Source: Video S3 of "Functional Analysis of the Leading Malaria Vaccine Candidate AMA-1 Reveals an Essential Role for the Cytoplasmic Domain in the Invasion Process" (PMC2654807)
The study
The authors film live Plasmodium falciparum, the human malaria parasite, in culture with human red blood cells (erythrocytes). The merozoite is the parasite form released when an infected red cell bursts. They compare merozoites with and without R1, a peptide that binds the surface protein AMA-1, and also test altered versions of AMA-1.

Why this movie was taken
It is a section of a longer recording (Video S2) that begins with a burst releasing merozoites, and it serves as the reference without R1 peptide. It is a single greyscale transmitted-light view with no fluorescent marker; the exact contrast method and the parasite line are not stated for this clip. Cells were kept at 37°C and 5% CO2 in a glass-bottom dish. Nominal rate 1 frame per second; the printed clock runs from 0 to 24 sec, and many file frames are repeats. No scale bar is given.

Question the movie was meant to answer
Without the peptide, what does a merozoite do at a red cell over these seconds, and how do the position and shape of each change, if at all?

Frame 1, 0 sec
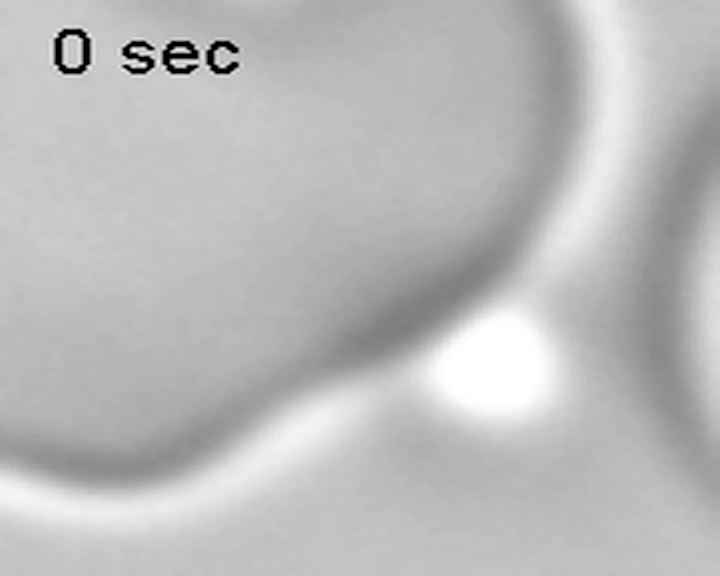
A *Plasmodium falciparum* merozoite sits on the outside of a red cell, at its rim. It is the compact, highly refractile body pressed against the lower margin of the large erythrocyte, with a second red cell close by. In the longer recording this clip was cut from, what is probably the same merozoite spent about the previous 14 seconds travelling over this cell's face and crossed the rim only in the last second or two, so this is a new position in an encounter already under way. The host outline is continuous between parasite and cytoplasm, with no sign of entry. The margin dips beside the lower lobe, but the longer recording shows that lobe and dip before the parasite got here, so they are not evidence of deformation. The glare hides which way the parasite's apical end points.

From other work, a merozoite first adheres by any part of its surface, often dents the red cell, then turns its apex to the membrane [PMC3961354]. Its micronemes and rhoptries release adhesins and AMA-1, which stays on the parasite, and the RON complex, which it inserts into the host membrane. AMA-1 binding to RON2 is thought to form the tight moving junction that anchors the actomyosin motor [PMC4344246]. The red cell is not phagocytic, but modelling suggests that adhesion-driven wrapping of its membrane could share the work with the motor [PMC4184798].

R1 binds AMA-1; without it here, this clip tests what AMA-1 left free allows: detachment, lingering attachment, or entry.

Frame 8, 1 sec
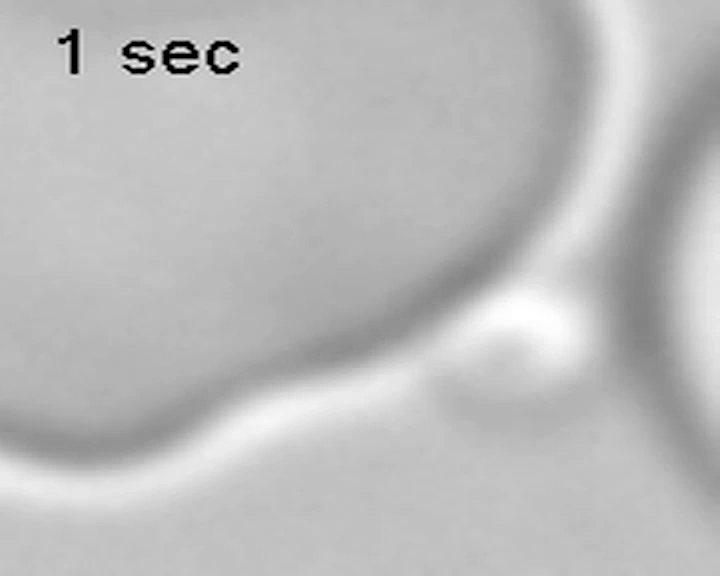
The merozoite stays at the red-cell surface but slips or turns on it, consistent with the mobile early contact that precedes commitment. Within a second its compact, uniformly refractile body becomes a bright arc around a greyer centre, displaced along the margin toward the neighbouring erythrocyte by up to a fifth of its own length beyond the host's drift. The red-cell edges stay about equally sharp, so the parasite itself has probably tilted, rolled or moved in depth; a loss of refractility like this cannot be read as entry. The host outline still runs unbroken between the parasite and the cytoplasm.

The host shows no clear response yet: it shifts bodily with little change in outline. The dip in its margin lies farther from the merozoite mainly because the parasite has moved along the edge, and the gap to the second red cell has narrowed. In other recordings, such rolling accompanies the search for apical contact, where AMA-1 and RON proteins can then engage; the apex is not resolved here.

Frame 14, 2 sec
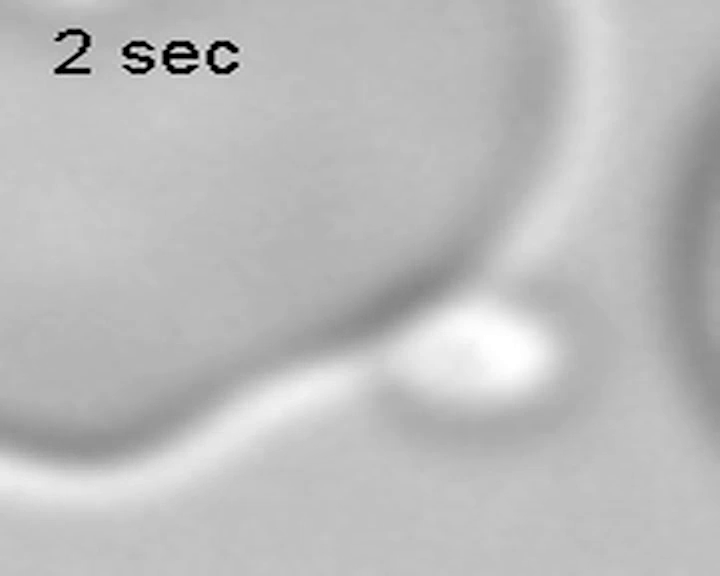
The merozoite rides with the red cell as the host drifts, so contact persists but entry has not begun. Host flank and far edge move away from the neighbouring erythrocyte together, without measurable change in the host's outline, so this is bodily drift and not bending under the parasite. The merozoite moves the same way and a little farther, slipping back along the margin over about the distance it advanced a second earlier. Such back-and-forth sliding or rocking suits adhesion that holds the surfaces near each other while still letting the parasite move.

The parasite's body is highly refractile again over most of its area, so the earlier greyer centre was a reversible change in orientation or depth. It now looks ovoid, with its long axis near the margin, but that does not identify its apex. The host's flank above the parasite has lost contrast, perhaps from a slight tilt in depth. The gap to the second red cell has reopened, and the host edge is still unbroken beside the merozoite, with no visible sign of a moving junction.

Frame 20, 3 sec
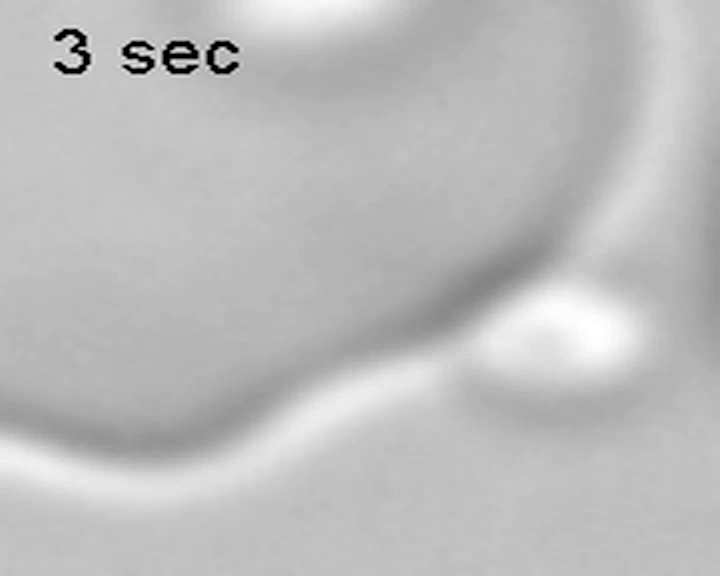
The merozoite keeps its grip as the host cell moves, so contact is holding but there is still no entry. Parasite, adjoining host margin and the host's far edge all shift toward the neighbouring erythrocyte by broadly similar amounts, about a fifteenth of the host's width. As in the previous second, the whole cell is drifting or being carried without changing shape, now in the opposite direction. The neighbour shifts less, so the gap narrows.

The parasite remains ovoid and narrowed along the margin, with a slightly greyer centre, probably a small tilt or change in depth. The dip beside it persists with little change, and the host edge still runs unbroken past its body. Riding along through this movement supports real adhesion, but it cannot show whether the bond is early and reversible or already an AMA-1–RON junction.

A second refractile body with a dark surround has come into view over the host. The longer recording shows it as a separate ovoid body moving over the cell face in the preceding seconds, so it is another merozoite exploring the same red cell, not relief of the cell itself.

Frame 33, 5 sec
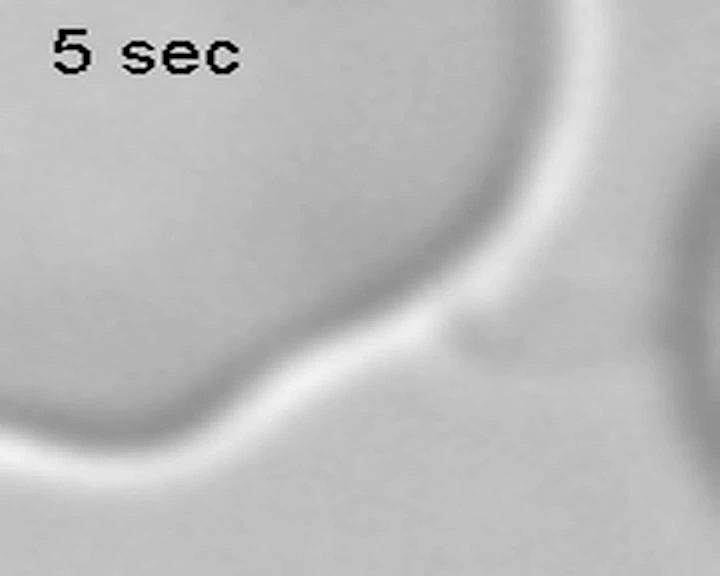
The merozoite moves in depth at the host's rim and after two seconds can barely be seen, but this is not entry. At 4 sec its body is much less refractile and stretches from the margin toward the neighbouring erythrocyte. By 5 sec only a faint trace remains outside the host, where it interrupts the bright rim. In the longer recording a red cell elsewhere keeps the same rim contrast through these seconds, while free merozoites brighten, fade and darken one by one. A parasite passing close to the focal plane, where a transparent cell gives little contrast, is therefore the best reading. Since it was probably above the cell's face earlier, it may be settling down the side of the rim. No parasite or vacuole appears inside, and in other recordings entry averages 10–11 seconds [PMC4344246].

The host drifts bodily away from the neighbour, keeping its outline, and its flank regains a crisp edge, perhaps from a slight tilt. The trace favours a parasite still in contact, perhaps also swinging its long axis away from the membrane; detachment remains possible. With the outline unchanged, there is still no sign that the parasite has dented the cell. The second merozoite over the host leaves view.

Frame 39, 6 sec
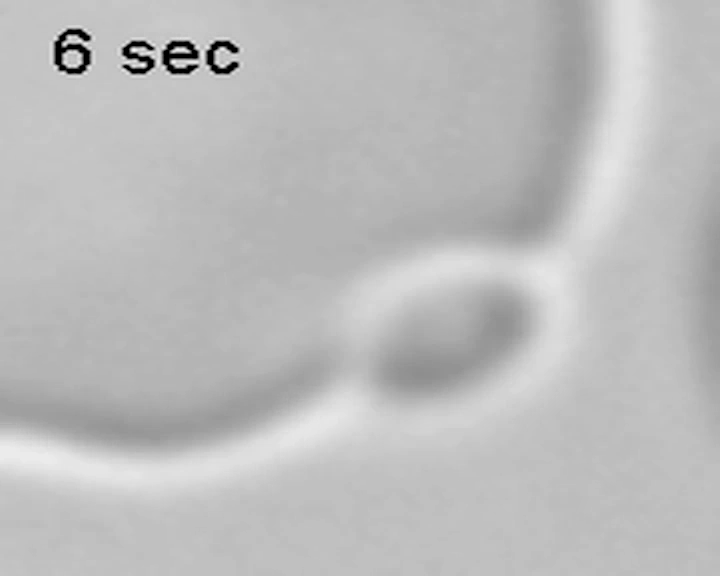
The merozoite is still on the red cell and now sits in a notch in its margin, so contact either survived the previous second or was regained at once, making lasting detachment unlikely. It returns as a distinct ovoid body, and the host edge, nearly smooth a second ago, bows inward around its inner face. The membrane may be denting and partly wrapping the parasite, as adhesion and parasite-generated force do in other recordings of pre-invasion contact. A parasite lying partly above or below the rim could look similar, and its switch from bright to dark-bodied suggests a change in depth or focus.

Its long axis lies roughly along the margin, which gives no support to my suggestion that it was swinging end-on. Both red cells move the same way, so most of their displacement is probably shared drift, but the parasite does not follow and ends up seated closer into the host. Its outer half remains outside, with no constriction or vacuole to indicate entry through a junction.

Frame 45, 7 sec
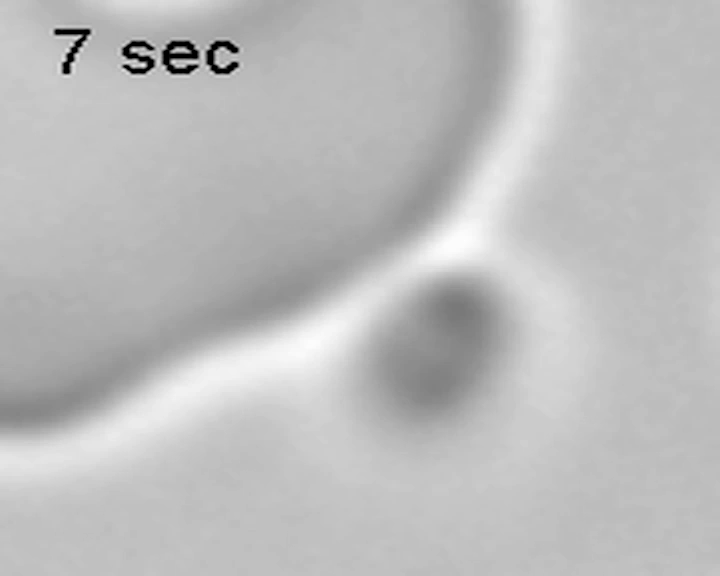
The red cell moves off the merozoite, undoing the close seating of a second ago, so that notch or overlap was transient and not the start of entry. The red cell's margin now runs nearly straight past the parasite, whose whole body lies outside. The entire host shifts bodily away from the neighbouring erythrocyte by about a tenth of its width while the merozoite stays almost in place. Apart from the vanished notch its outline is unchanged, so the separation comes from the whole cell's movement more than from the parasite backing out. A bond that lets the host move this far past the parasite is unlikely to be a fixed junction. Elastic recoil of the spectrin-supported membrane could smooth a dent this quickly, but the end of an overlap in depth would look similar.

The merozoite's long axis now stands more steeply to the margin, with its darker end nearest the host, where the bright edges merge. Contact may have narrowed to that end, perhaps a step in reorientation, but merging halos could hide a gap, and the end cannot be identified as apical. The second merozoite, still over the host's face, is partly back in view.

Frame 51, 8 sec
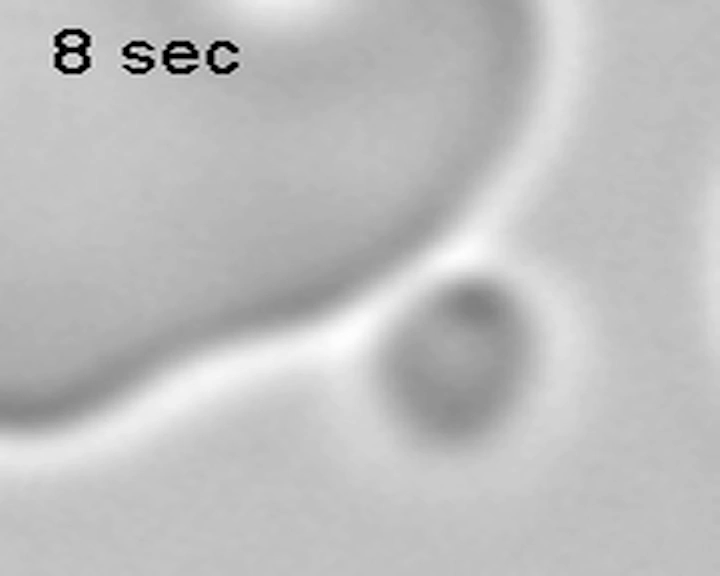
The merozoite keeps its place at the host surface while its body resettles; contact probably continues and entry still has not begun. The host drifts back toward the neighbouring erythrocyte without changing shape, and this time the parasite moves with it by about the same amount, which supports adhesion. Its darker end keeps its position beside the membrane, while the rest becomes broader, rounder and more sharply bounded, extending slightly away from the host. A merozoite cannot grow in a second, so it has probably rolled to show a wider profile or come closer to focus. The pattern fits a parasite pivoting about a held end, but the dark spot could be the nucleus or dense apical organelles, so it does not show that the apex is engaged.

The host's margin curves in slightly beside the parasite, but no more than its own resting shape, so there is no evidence of fresh denting. The second merozoite over the host shifts farther than the cell does, as expected of a separate parasite moving on its surface.

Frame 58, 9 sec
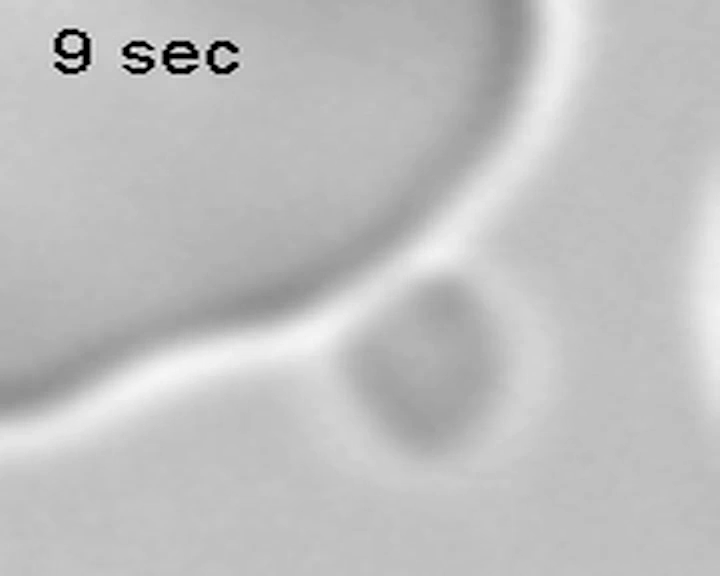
The merozoite shifts along the red-cell surface, so its contact still looks mobile rather than locked in place, and entry has not begun. It moves along the margin toward the host's lower lobe by about a fifth of its own length. The host as a whole hardly moves in that direction and keeps its outline, so drift explains little of the step; it is probably a slide or a roll over the membrane. The dark end travels with the body and loses contrast, which weakens my idea that the parasite was pivoting about a held end.

The parasite's host-facing side now looks flatter and runs parallel to the margin, as if a broader face were against the membrane. That would suit side-on adhesion better than apical engagement, although merged halos could exaggerate the flattening. The host's margin stays unbroken and only gently curved, with no wrapping or constriction. The second merozoite has gone from this view; in the longer recording it is still over the host's face but fainter.

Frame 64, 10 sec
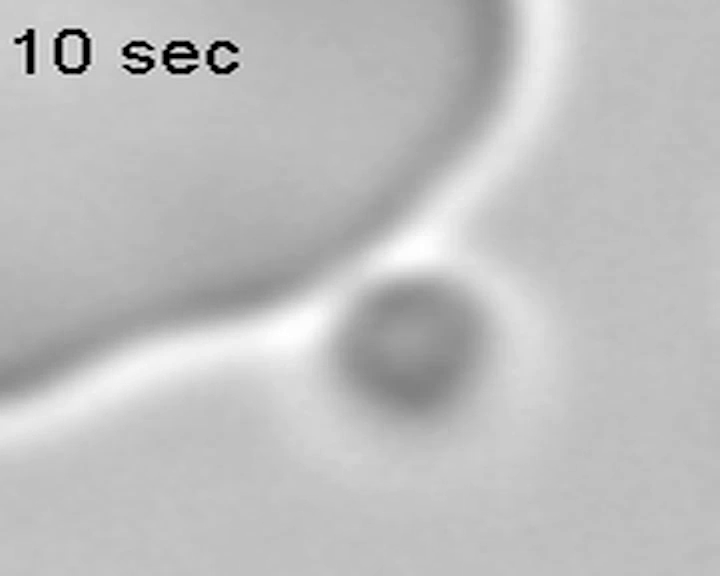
The merozoite rolls or tips again while staying with the red cell, so its contact persists but still looks like a mobile pre-entry attachment. Its angular, elongated body becomes shorter, nearly circular and darker within a second. A merozoite is egg-shaped, so a round profile probably means its long axis has swung toward the line of sight; a change in depth could add to the effect, and real shrinkage this fast is unlikely. If so, its apex would not be pointing straight at this margin.

The flat host-facing side has become rounded, and bright wedges now flank the nearest point, as if contact had narrowed to a small patch. This weakens my earlier reading of broad side-on adhesion, though a thin gap cannot be excluded. Parasite and host shift by similar amounts, as expected if adhesion couples them, while the neighbouring erythrocyte leaves view in the opposite direction. The host margin remains unbroken, with no wrapping or constriction.

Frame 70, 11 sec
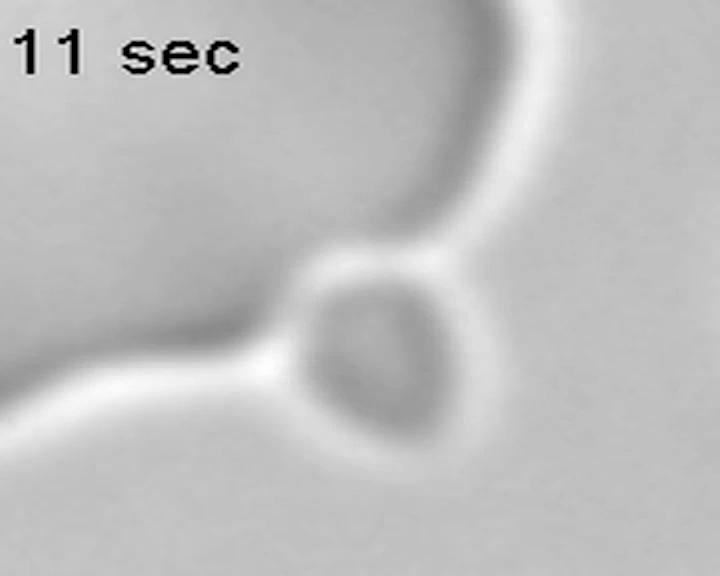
The host membrane bends around the merozoite again, seating it in a deeper notch than at 10 sec. The red-cell edge withdraws around the parasite's inner face while the shoulders on both sides bulge outward, and the parasite shifts toward the host. Opposite movements over such a short stretch of margin cannot come from drift alone. They suggest local wrapping driven by adhesion and perhaps the parasite's motor, although passive flexing or overlap in depth could contribute.

The merozoite regains a longer, paler, ovoid profile, so its long axis has probably swung back toward the image plane, which supports a reversible turn at 10 sec over any shrinkage. Its broader end faces the host and its narrower end points outward. The apex is usually the narrower end, so this gives no support for apical engagement, but the outline alone cannot settle polarity. The outer half remains outside, with no constriction or vacuole; the notch at 6 sec relaxed within a second, so this one does not yet show entry.

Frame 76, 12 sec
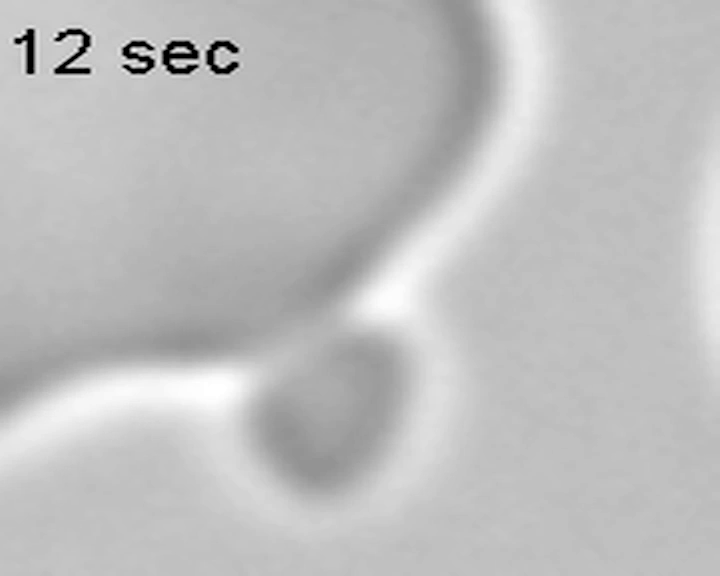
The host membrane rebounds and the merozoite moves outward with it, yet the two surfaces now look more closely joined than at any earlier moment. The notch of 11 sec fills in and the margin bulges toward the parasite, so that dent, like the notch at 6 sec, was transient. The parasite shifts outward and toward the lower lobe by about a third of its length beyond the host's small drift, so this is local movement of parasite and membrane together. In other work, the last deformation before entry ends in such a recoil, with the parasite pulling back on the membrane by its apical end at about the time the tight junction is expected to form [PMC8206130]. The same may be happening here.

The bright line that separated parasite from host has disappeared across a broad patch, and the parasite's dark border is open there, with grey running into the host. The membranes have probably come into close apposition. A tight junction with AMA-1 bound to RON proteins would fit, but so would strong adhesion or overlap in depth. The parasite's broad face still meets the host and almost its whole body remains outside, so entry is not yet evident.

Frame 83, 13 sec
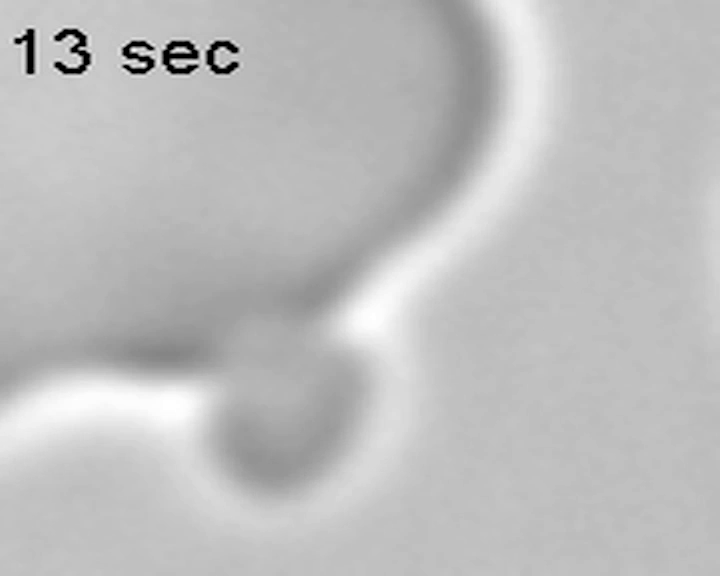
The merozoite may now be starting to enter: this is the first moment when part of it seems to lie inside the red cell's outline. The close contact of 12 sec has held and deepened. The host's dark rim, faint but traceable then, is now interrupted, and a pale rounded cap continuous with the parasite reaches slightly past it into the cell. Most of the body is still outside, as an open U with a blunter outer end, so it has probably turned a little as well.

Parasite and adjoining margin move together toward the host's lower lobe while the upper flank barely shifts, which implies firm attachment and local bending rather than drift of the whole cell. The bright edges stop sharply on either side of the contact, where a moving junction would sit. AMA-1–RON binding could be anchoring it while the actomyosin motor pushes inward, but no clear constriction or vacuole is visible. Overlap in depth or another transient notch remains possible, so continued inward progress is needed to confirm entry.

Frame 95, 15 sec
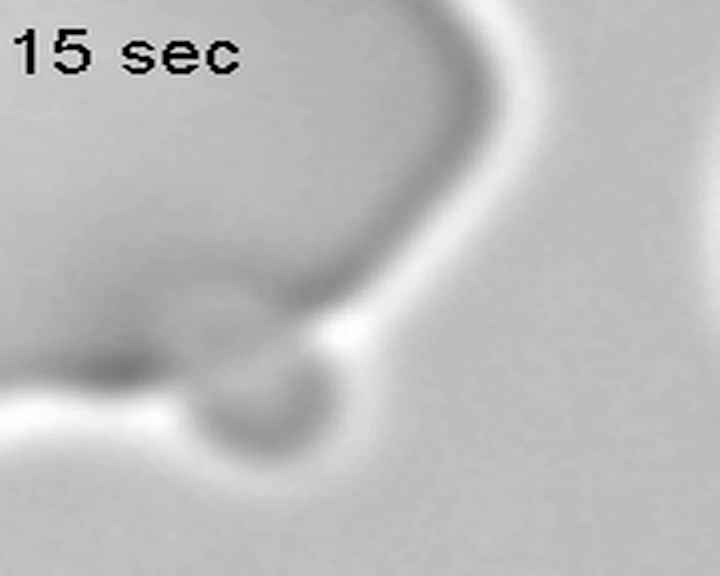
The merozoite is now entering the red cell: about half of it appears to lie inside, and entry has continued through both seconds. The part outside shortens from a deep U to a shallow cup while a pale, rounded lobe, continuous with it, grows within the host. The adjoining margin does not draw back and even shifts slightly outward as the parasite's outer end moves inward, unlike the notches at 6 and 11 sec. Simple wrapping or overlap in depth is therefore less likely.

The two halves meet in a slight waist between the host's bright edges, where a moving junction should lie. AMA-1–RON complexes probably anchor it while actomyosin pulls the parasite through. The inner lobe is probably the parasite in its forming vacuole, dimmed because haemoglobin-rich cytoplasm matches its refractive index better than medium does. Since entry is known to be apex-first, my doubt at 11 sec about the broad face was probably misplaced.

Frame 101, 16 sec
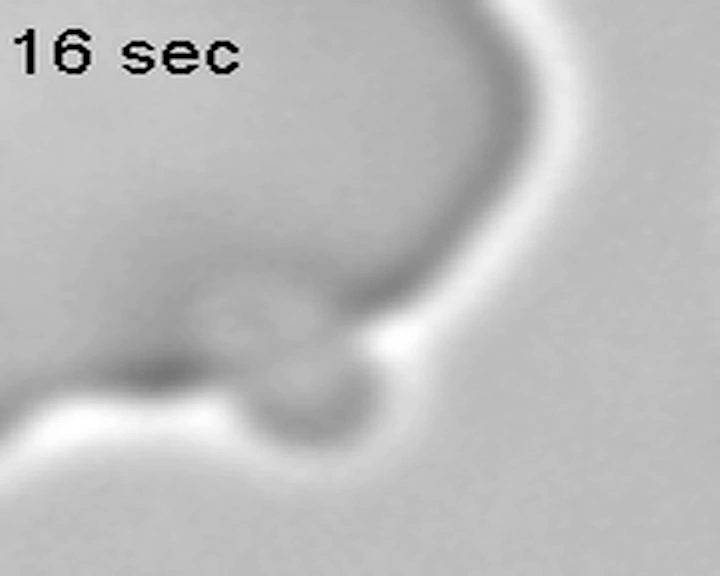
The merozoite is still driving inward, and more than half of its body now appears to lie inside the red cell. The whole host shifts bodily in the direction of the neighbouring erythrocyte, carrying the junction region and parasite with it, and the neighbour leaves view the same way, so much of the displacement is drift. Against that drift, the parasite's outer end moves toward the host, and its external cup becomes shallower. The inner lobe grows broader and more clearly outlined.

The waist between the bright edges barely changes position relative to the adjoining host margin while the parasite passes through it. That is what a moving junction anchored in the host membrane should look like: the actomyosin motor pulls the parasite forward, so the ring travels rearward along its body. The ring itself, and the AMA-1–RON complexes thought to form it, are not resolved here. The pale boundary around the inner lobe may include the forming vacuole, but the vacuole membrane cannot be separated from the parasite's own edge.

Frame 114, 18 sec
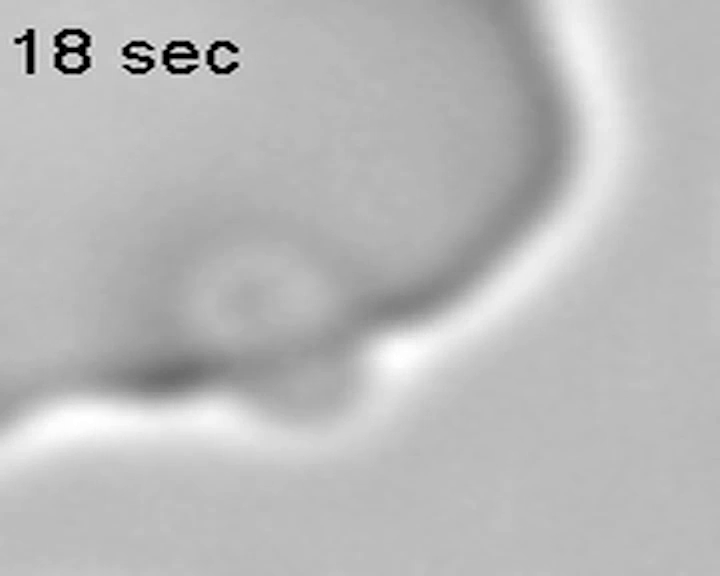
The merozoite is close to completing entry: most of its body now appears to lie inside the red cell, with only a low bump left outside. Progress is uneven. The parasite moves little by 17 sec, then over the next second its outer end draws in by nearly a fifth of its length while the inner lobe becomes a distinct rounded body with a pale rim and darker centre. The host's dark margin, open across the neck until now, is faintly traceable between the two parts. The junction has probably travelled to the parasite's rear, narrowing the opening behind it, but this does not show that the membranes have sealed.

The bump is probably the trailing end, though puckered host membrane or shed surface coat could contribute. The pale rim may include the vacuole, and the dark centre may be optical. By 18 sec the whole host has drifted toward the neighbour's side while its outline keeps its shape, so the parasite's step inward is its own movement and not a bend of the cell around it.

